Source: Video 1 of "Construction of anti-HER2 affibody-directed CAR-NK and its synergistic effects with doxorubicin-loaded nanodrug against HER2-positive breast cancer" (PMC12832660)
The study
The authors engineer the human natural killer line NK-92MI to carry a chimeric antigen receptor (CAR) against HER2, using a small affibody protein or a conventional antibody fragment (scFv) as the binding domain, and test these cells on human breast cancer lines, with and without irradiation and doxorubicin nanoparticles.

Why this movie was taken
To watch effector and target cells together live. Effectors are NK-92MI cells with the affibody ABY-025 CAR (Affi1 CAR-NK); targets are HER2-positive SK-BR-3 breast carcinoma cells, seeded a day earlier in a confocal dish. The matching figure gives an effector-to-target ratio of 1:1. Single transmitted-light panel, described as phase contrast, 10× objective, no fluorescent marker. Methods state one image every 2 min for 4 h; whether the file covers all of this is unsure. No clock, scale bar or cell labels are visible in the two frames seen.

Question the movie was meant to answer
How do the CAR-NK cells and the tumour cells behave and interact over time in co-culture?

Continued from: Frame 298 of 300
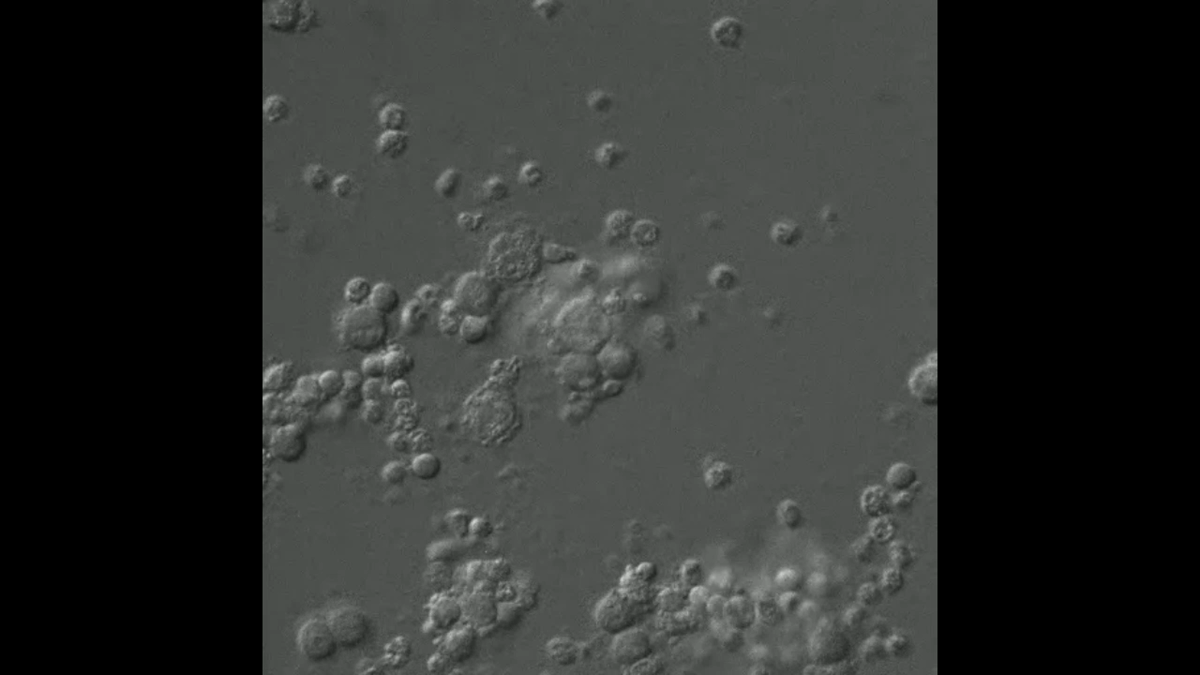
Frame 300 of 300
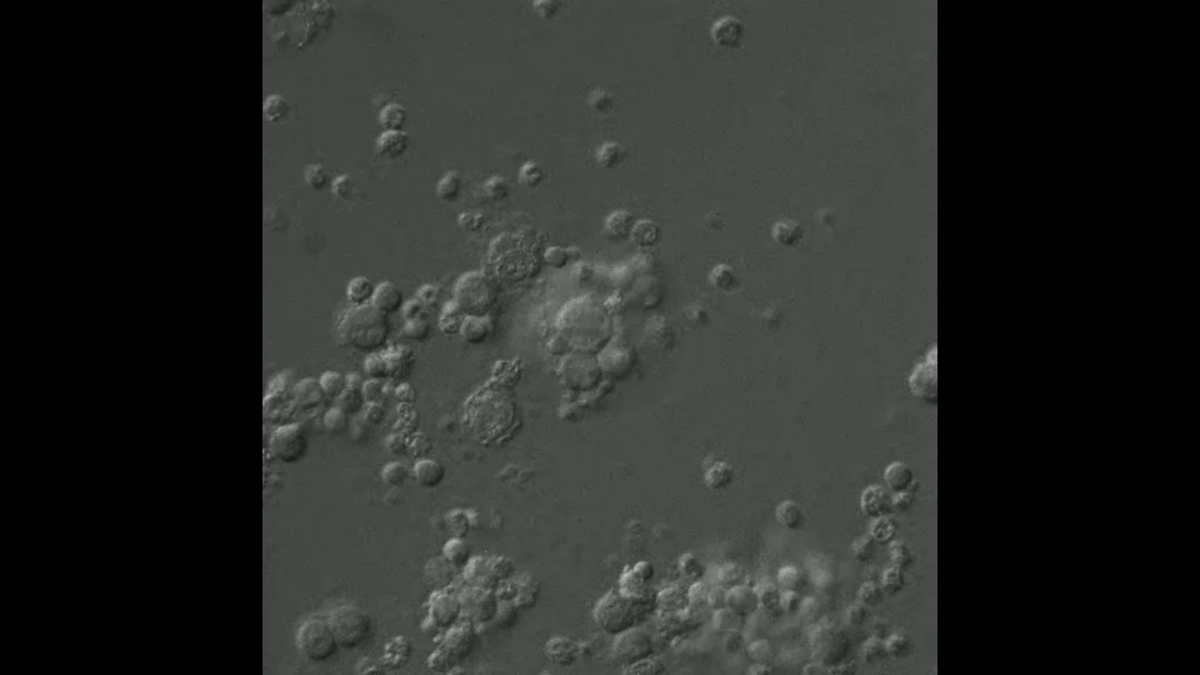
The smooth oval tumour cell ends the movie raised and apparently whole, with raft cells still beside it and its rim unchanged from the images before. It has met probable killers many times without rupturing, so it either resists or was never effectively engaged.

The small, probable killers keep reshaping. The tapered cell at the uppermost ghost rounds up without leaving, as expected if its uropod retracts through actomyosin contraction. The curved cell beside the left-hand pair gives way to two compact spheres, either by rounding up or by an overlapping neighbour coming into view. The rounded bodies at the top of the lower central group stay together on its coarse remnant.

All this appears in one step, so crawling and flow cannot be separated. The ghosts and coarse remnants remain beside intact targets, leaving an end state of probable, uneven killing whose CAR dependence is untested here.

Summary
CAR-NK cells should bind HER2 on SK-BR-3 cells, form a synapse and deliver perforin and granzymes; none of this molecular machinery is visible here. The small, round, probable killers moved mostly as adhesive rafts that flow swung around anchored tumour cells, while single cells stretched, rounded up and probed. Contacts were present from frame 1. The first target to fail was in the lower central group: it contracted at about frame 28, with two smooth cells attached, and was a coarse mound by frame 43. Three targets became flat ghosts: the uppermost granular cell from frame 49, its contracted neighbour by about frame 120, and the large ragged cell by about frame 130. The lower cell of the left-hand pair collapsed at about frame 48 and was in lumps by frame 126. One tumour cell rounded from about frame 48 and divided at frames 136–148; both daughters were ragged or coarse by frame 241 and shrunken by frame 265. A second wave at frames 198–225 took a cell that ballooned and ruptured, two large cells in the lower-left group, two at the left edge, and two small smooth cells that were probably killers. The smooth oval cell and others stayed raised to frame 300. Clock times are uncertain: the 300 frames hold only about 200 distinct images, which at 2 min would last about 6.6 h, not the stated 4 h.

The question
The movie answers the question partly. It shows well how the cells interact: probable killers gather in rafts, touch targets repeatedly, change shape on them, and sometimes leave (frames 27–43, 198–219). One small cell kept to the ragged target's lower edge from the first images until after its collapse. About a dozen cells fail, in at least three ways: contraction to a coarse body, flattening into a ghost, and ballooning. Other work also finds that NK cells kill epithelial tumour cells by apoptotic and necrotic modes (PMC8323222). The movie does not show that CAR-NK cells caused these deaths. Identities rest on form, raft movement and focus obscure many contacts, granule release is invisible, and no tumour-only or CAR-negative control is present. One internal comparison helps a little: a spread pair of tumour cells at the lower left, on which no smooth killer was seen to dock, stayed unchanged throughout. But the contacted oval cell also survived, and the late deaths cluster in time. Directed homing is unproven, because flow carries the rafts.

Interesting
1. Two targets contracted well before flattening into ghosts (frames 31 to about 120, and 52 to about 130), whereas the uppermost one flattened with no prior contraction. Apoptosis passing into secondary lysis could explain the first two and direct rupture the third. Gasdermin E could contribute, though it is often silenced in breast cancers (PMC12187758). I am fairly sure of the sequences, unsure of the mechanism. Test with a caspase-3 reporter, annexin V, a membrane-impermeant DNA dye and gasdermin E knockout.

2. The upper cell of the left-hand pair carries small spheres at its edge in many frames from 1 to 300, yet stays raised. Low HER2 could explain this, since a HER2-directed CAR-NK-92 line mostly spared low-HER2 targets (PMC12135394); weak synapses, exhausted granules or resistance could too. I am moderately sure of prolonged contact, though the spheres may exchange or not be killers. Test with labelled cells, HER2 staining, and calcium and degranulation imaging.

3. Two small smooth cells attached to a dying tumour cell themselves died; one blebbed, swelled and burst (frames 196–225). If they were killers, fratricide after taking up target antigen, described for CAR-NK cells (PMC7615527), is one possible cause; spontaneous death is another. In other work few NK cells died while killing serially (PMC1828617). I am fairly sure of the death, unsure of identity. Test with labelled killers and a death dye, with and without HER2-positive targets.

